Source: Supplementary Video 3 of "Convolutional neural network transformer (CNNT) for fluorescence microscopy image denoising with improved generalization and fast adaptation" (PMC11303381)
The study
The authors pre-train an image-denoising network on paired low- and high-quality volumes from one microscope type, fine-tune it on a few volume pairs from other microscopes, and test it on cells, zebrafish and mouse lung tissue.

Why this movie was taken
It tries the network on live animal imaging. A transgenic zebrafish (about 5 days post fertilization, anaesthetised, in agarose) was filmed by two-photon microscopy with fast, gentle illumination. Top row: liver, DsRed in hepatocytes. Bottom row: exocrine pancreas, GFP in acinar cells; the paper identifies the big black structure as the Langerhans islet and black spots inside the GFP signal as zymogen granules. Left column ("Raw"): images as acquired. Right column ("CNNT"): the same images after the network, fine-tuned on 10 zebrafish volume pairs. Time-lapse z-stacks took 1.7 to 3.2 s each (75 ms per z step); the interval between movie frames is not stated and no clock is printed. Scale bar length is not known here.

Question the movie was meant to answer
What can be seen of liver and pancreas tissue over time in a live fish, and how do the raw and processed images compare?

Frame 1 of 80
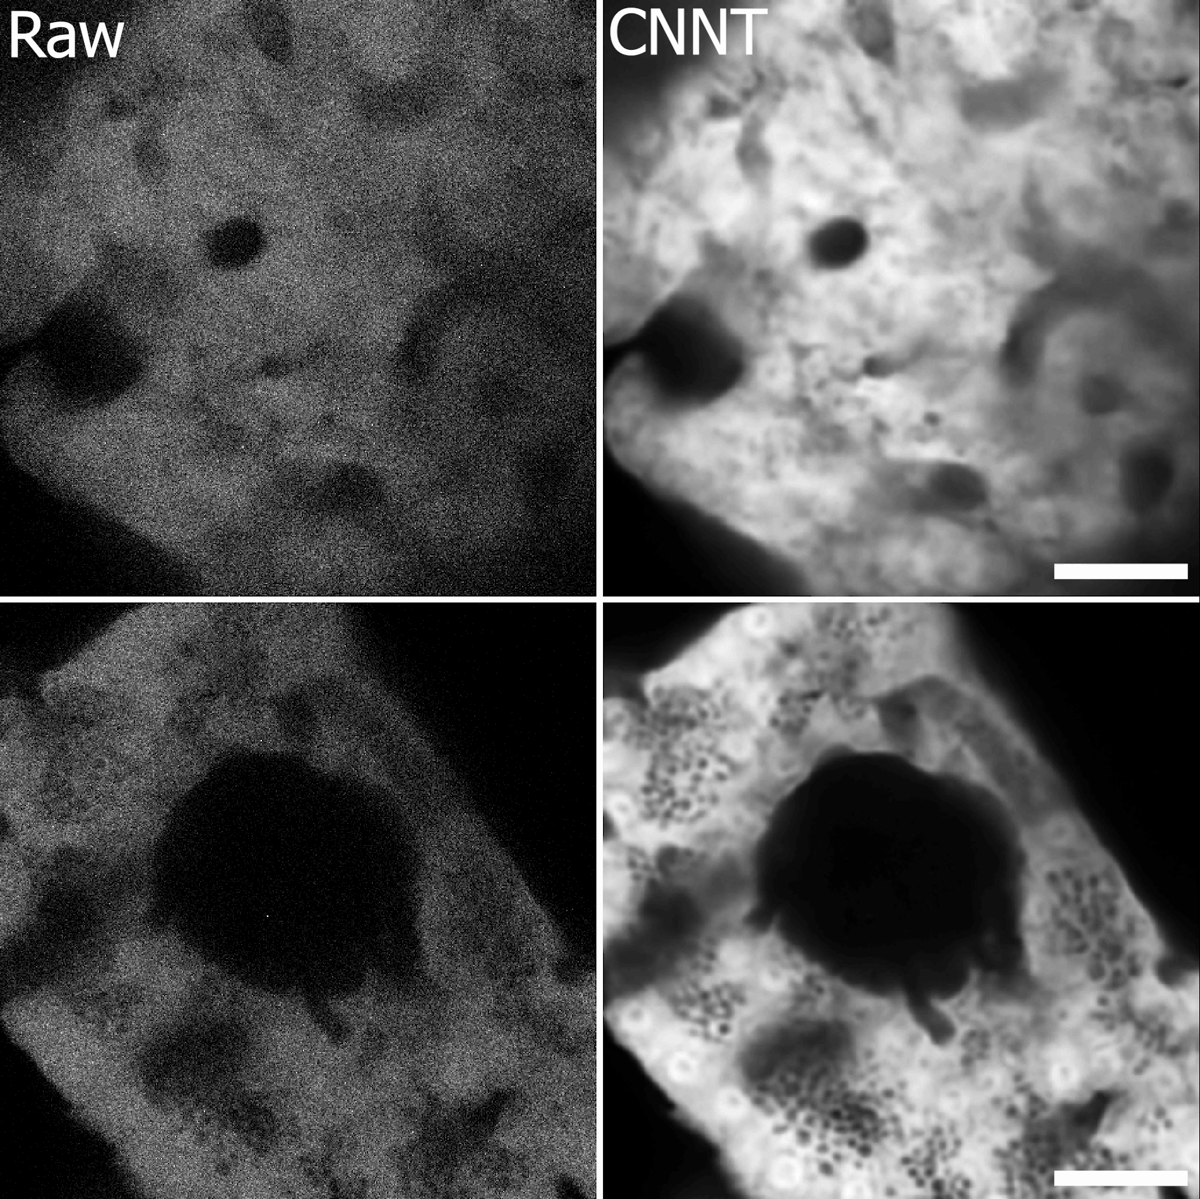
Two digestive glands are at work in a living larva. In the liver, DsRed fills the hepatocytes, which process nutrients and exchange material with blood in the sinusoids between them. Unlabelled spaces interrupt this nearly continuous parenchyma: the sharp oval and the larger gap near the liver's edge are probably vessels in cross-section, though a single plane cannot rule out ducts or large vacuoles. Smaller dark dots within the hepatocytes may be lipid droplets or other vesicles.

In the pancreas, GFP-filled acinar cells make digestive enzymes and store them in zymogen granules, which exclude cytosolic GFP and so appear as dark dots. The granules sit in tight clusters rather than scattered, fitting the known polarity of acinar cells, which gather granules at the apical side, facing the lumen. Faint rings away from the clusters are probably nuclei. The acinar tissue wraps around the islet, whose endocrine cells lack the GFP and leave a large dark body; its short finger-like extension could be a vessel or islet tissue.

The acinar cells are well stocked with granules, but one frame cannot show secretion or flow. The movie asks whether such motion can be followed under gentle light. Raw images support the large spaces and islet; most individual granules are clear only after CNNT, so fine detail needs caution.

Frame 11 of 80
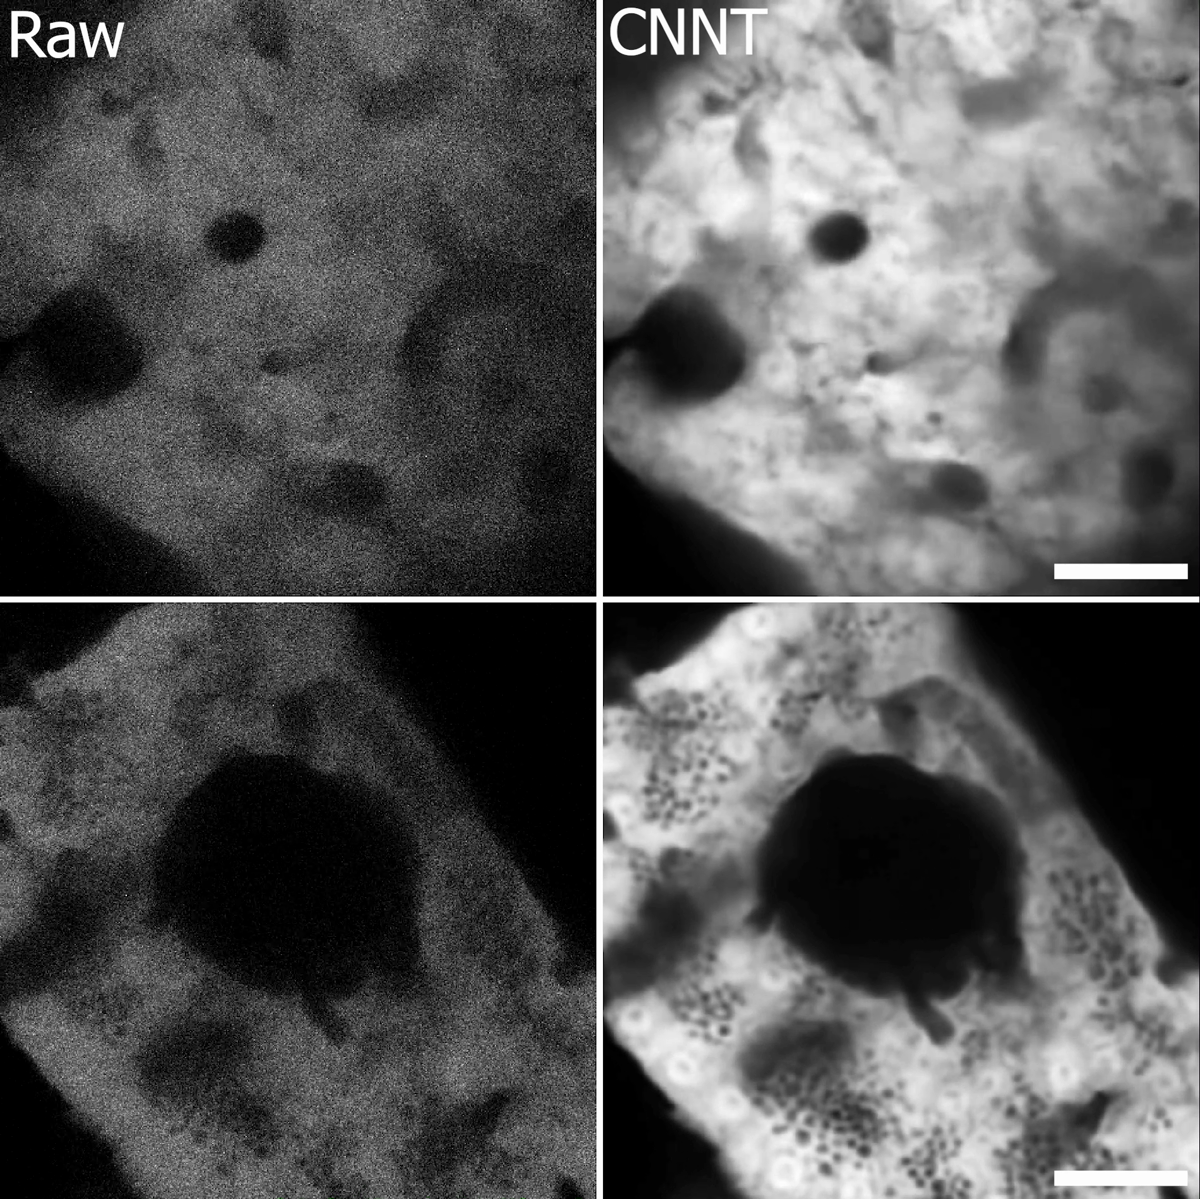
The liver rocks between two positions, one recorded volume after the next. The oval space alternates between a tilted and a rounder form, and the gap at the liver's edge widens and narrows with it; the swing grows and is largest at the end, when the gap's section is about a tenth larger than at the start. The raw images show the same. In that last step the oval's area grows only about 4%, while its centre moves by nearly a tenth of its length and the liver margin below the gap draws slightly inward. Tissue displacement or a small depth shift therefore explains more than blood distending vessels. Fine dots among the hepatocytes fade at the same moment, which fits a depth shift. Alternation this regular suggests a fast rhythm, perhaps the heartbeat, caught once per volume.

The acinar cells keep their zymogen granules in the same clusters around an unchanged islet, apart from one volume in which the islet's extension moves very slightly and returns. No granule loss or fusion is evident, consistent with cells storing enzymes rather than secreting in bulk. The steady clusters make it likelier that CNNT shows real granules, though a bias repeated by the network remains possible.

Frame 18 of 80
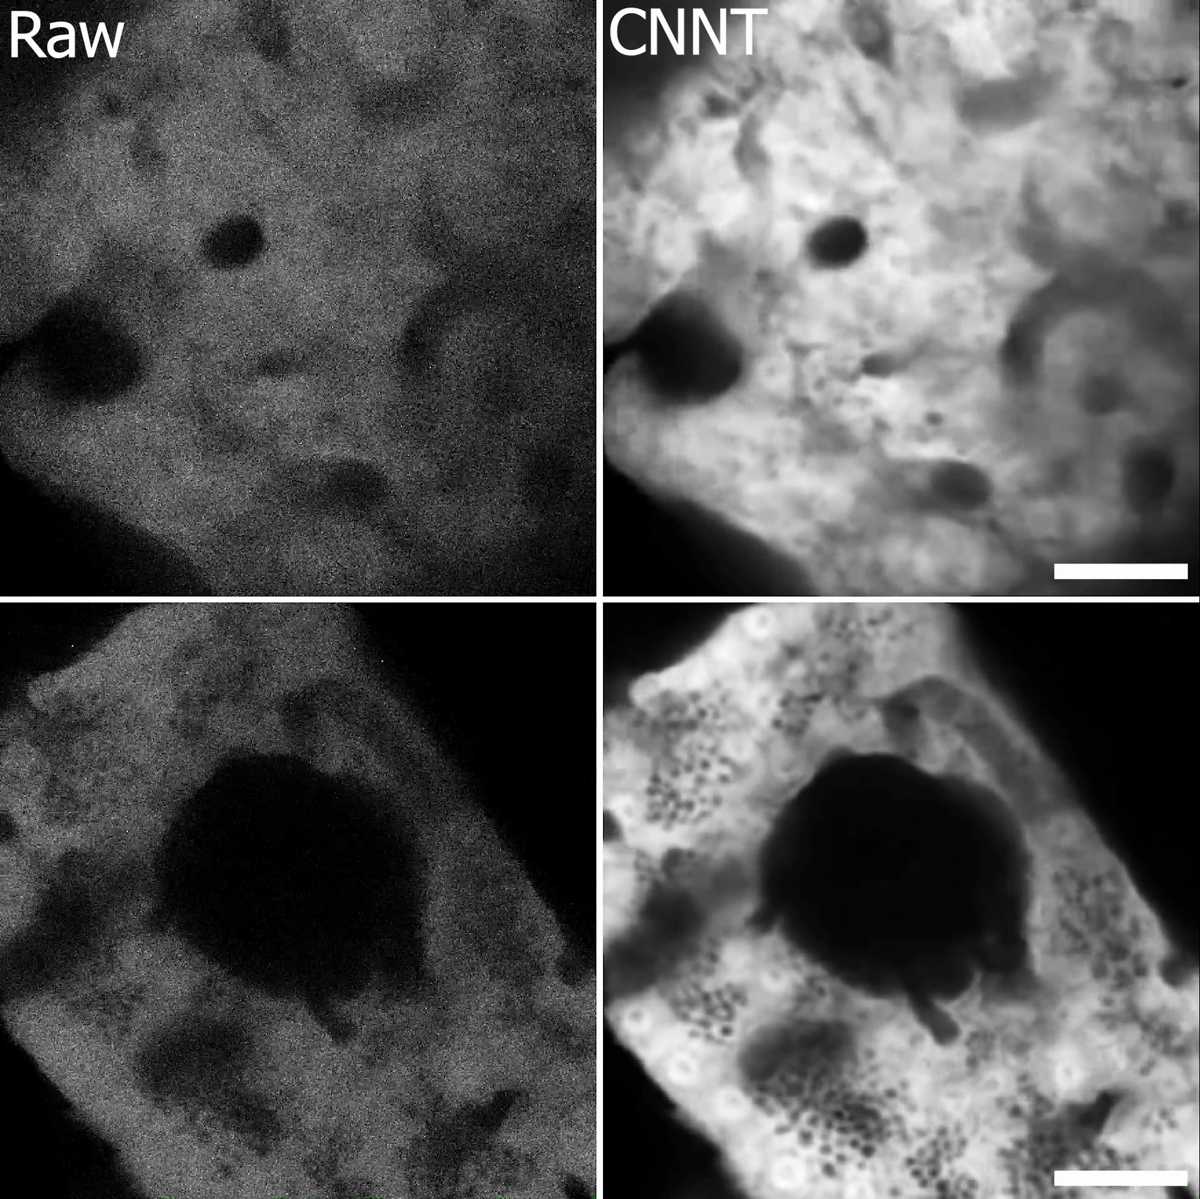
The liver keeps rocking, and this frame catches it in its narrow phase. The oval space and the space at the liver's edge narrow in the first new volume, widen again in alternate volumes, clearly two frames before the end, and then narrow once more, in the raw images too. They change together, so they probably share a cause, but a single relaxation after vessel filling would not keep reversing like this. A larval heart beats about three times a second at this age [PMC11413934], faster than these stacks repeat, so a regular heartbeat sampled once per volume could appear as this slow alternation; the movie cannot confirm it.

The pancreas now moves too. In the last step the islet, its finger-like extension and the acinar tissue beside them shift toward the nearest pancreatic margin by about 1% of the islet's width, and the margin and the granule clusters beyond the islet shift the same way. Zymogen granules between islet and margin look less distinct as this happens, but the cluster persists, so movement or a slight focus change is likelier than secretion.

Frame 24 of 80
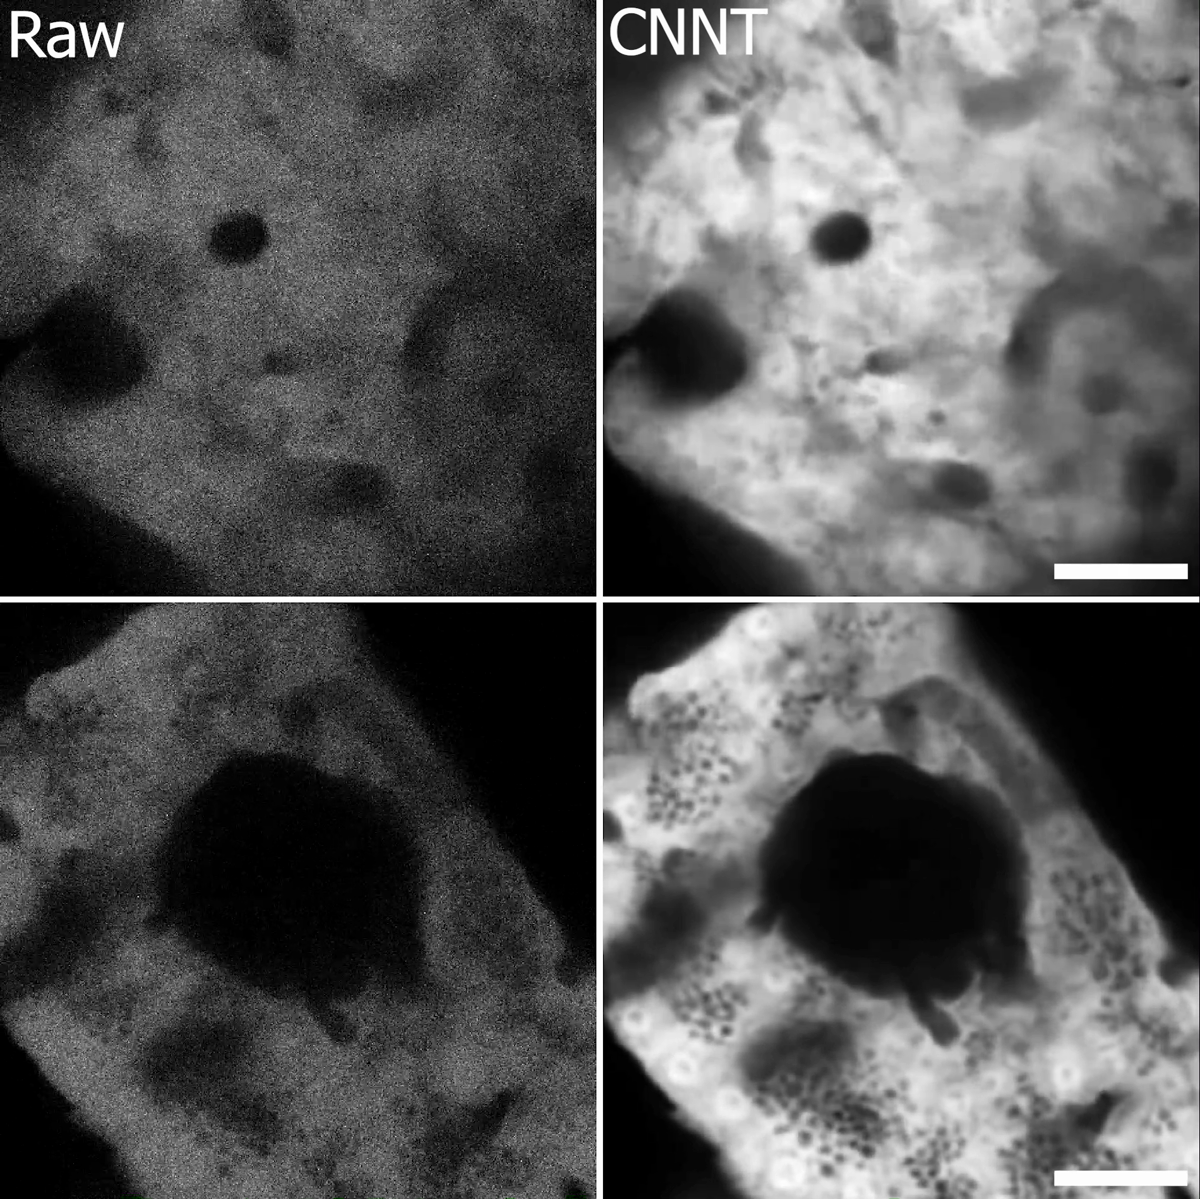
The pancreas recoils and is then pushed again. Over the first few frames the islet, its extension and the surrounding acinar tissue move back from the nearest margin, and near the end they return toward it by about 1% of the islet's width, in the raw images too. The zymogen granules between islet and margin become distinct during the recoil and soften a little with the second push, still in the same cluster. Secreted granules would not be replaced in place so quickly: acinar cells take far longer to make and pack new enzyme. Clarity that follows position points to movement or focus and strengthens the reading that nothing was released.

The liver again alternates between its two forms and ends in the wide one. The oval space rounds up and its centre shifts, and the space at the liver's edge becomes at least as wide as in its earlier widening, while the liver margin draws inward and the fine dots among the hepatocytes fade. Vessel filling alone would not carry margin and parenchyma along, so tissue displacement, perhaps driven by heartbeat or gut, remains the better explanation.

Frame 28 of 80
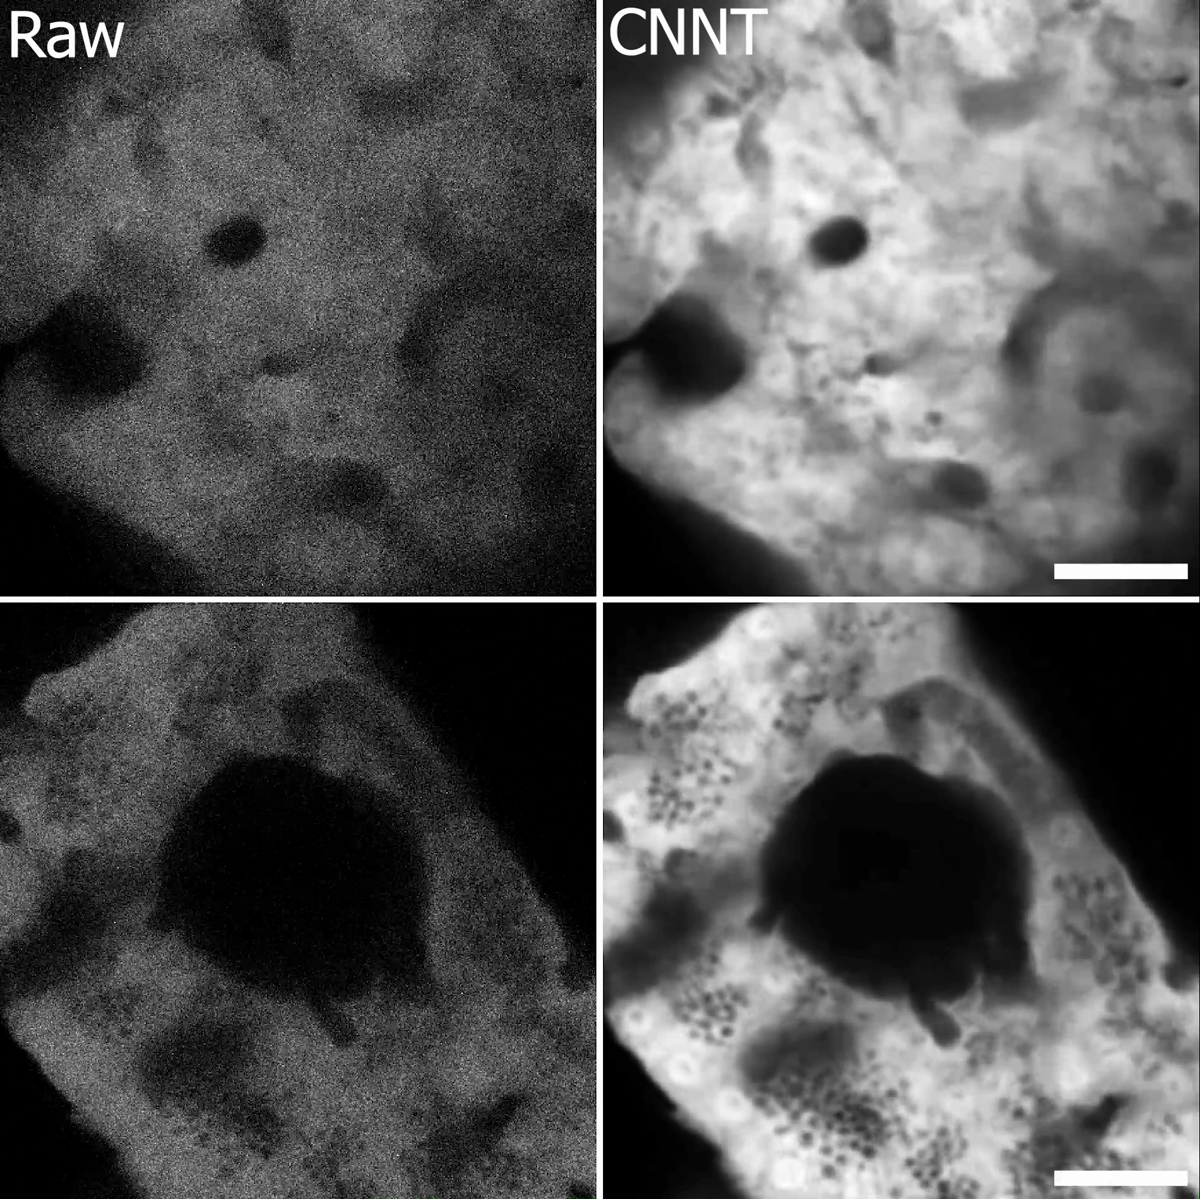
The liver shows no lasting change, but its two sharp-edged spaces do not sit still. The small oval narrows and tilts, rounds up in the next recorded volume, which the movie shows twice, then returns to the narrow tilted form. The upper wall of the space at the liver's edge dips and recovers with it, and the liver margin draws inward and comes back. The raw images show this too. Such fast, regular switching argues against slow filling and relaxation: these frames catch different phases of a recurring motion. Heartbeat is a plausible driver, either by pulsing vessel walls or by rocking the liver through the focal plane. Fine dots among the hepatocytes fade in the wide phase, favouring some tissue motion, though vessel pulsation could coexist.

The pancreas relaxes at first and then is carried further toward its nearest margin than before. The islet and its extension shift by about 1% of the islet's width in the last step, and the acinar cells between islet and margin by more, so the gland stretches slightly as it moves. Their zymogen granules blur but stay clustered, giving no evidence of secretion. The notch in the opposite margin is also slowly deepening, probably as a different depth comes into view.

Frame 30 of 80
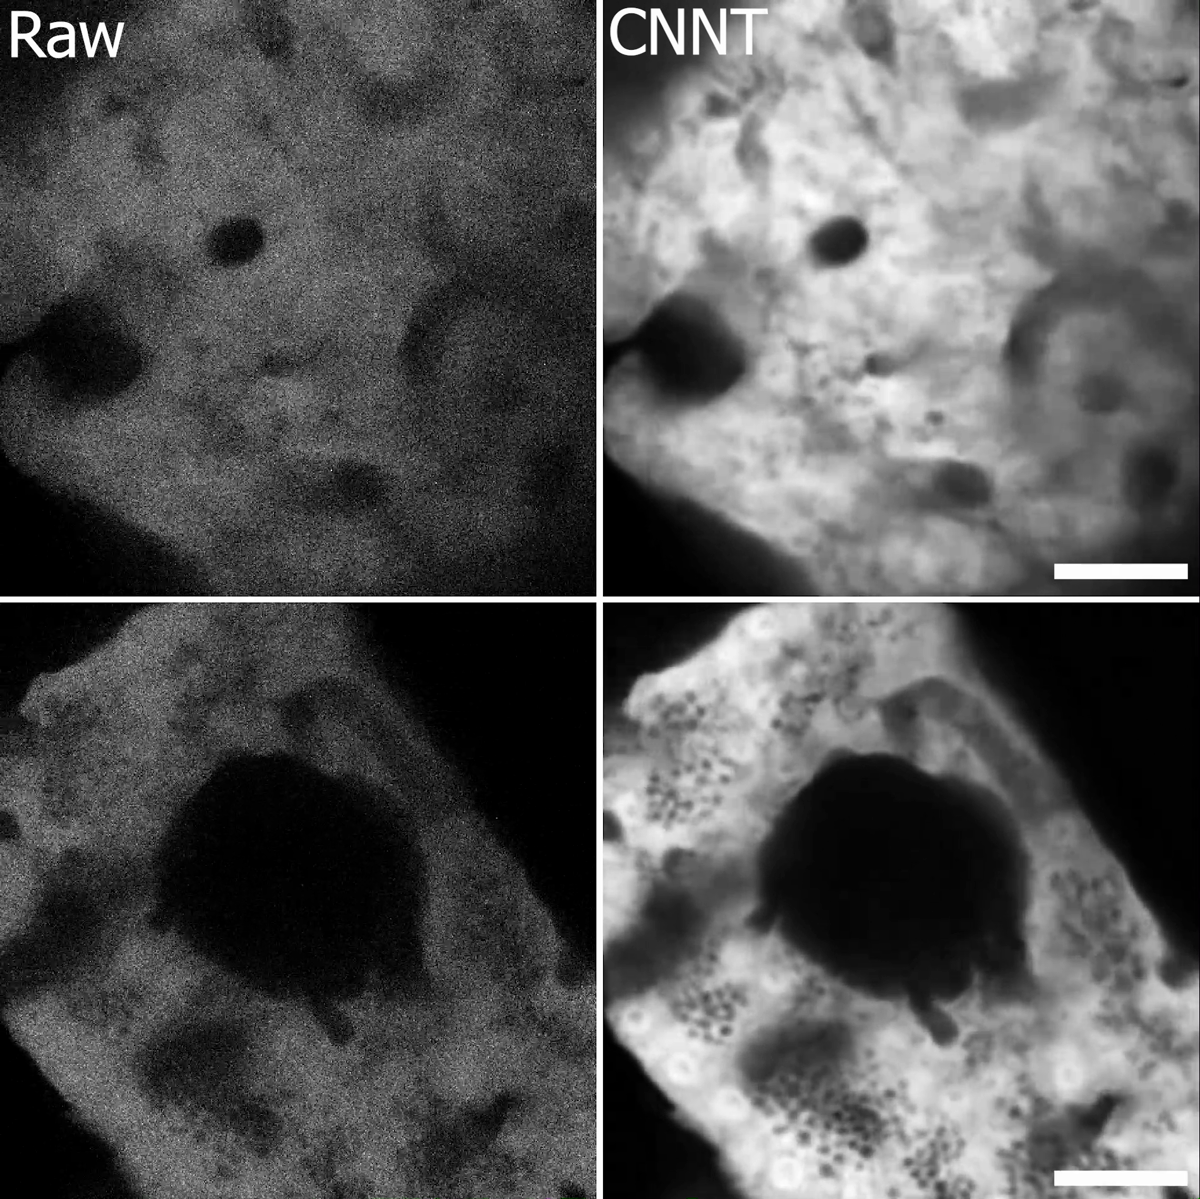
The liver repeats its brief excursion and ends where it began. For a single volume the small oval space becomes rounder and shifts, and the space at the liver's edge bulges along its upper wall. Both then return to their earlier shapes, and the raw images follow the same course. The liver margin below the edge space draws inward and the deeper-looking gap shifts sideways, each by an amount similar to the oval, so this corner of the liver moves as tissue and the vessel walls are not pulsing alone. A small depth shift probably adds to it, since the fine dots among the hepatocytes fade and return. The motion has now reversed in nearly every volume, which fits a regular driver such as heartbeat sampled once per stack; its true rate cannot be read here.

In the pancreas, the islet, its extension and the acinar tissue beside them relax part of the way back from their last displacement. The zymogen granules between islet and margin remain blurred but clustered, with no sign of secretion. The notch in the opposite margin continues to deepen slightly.

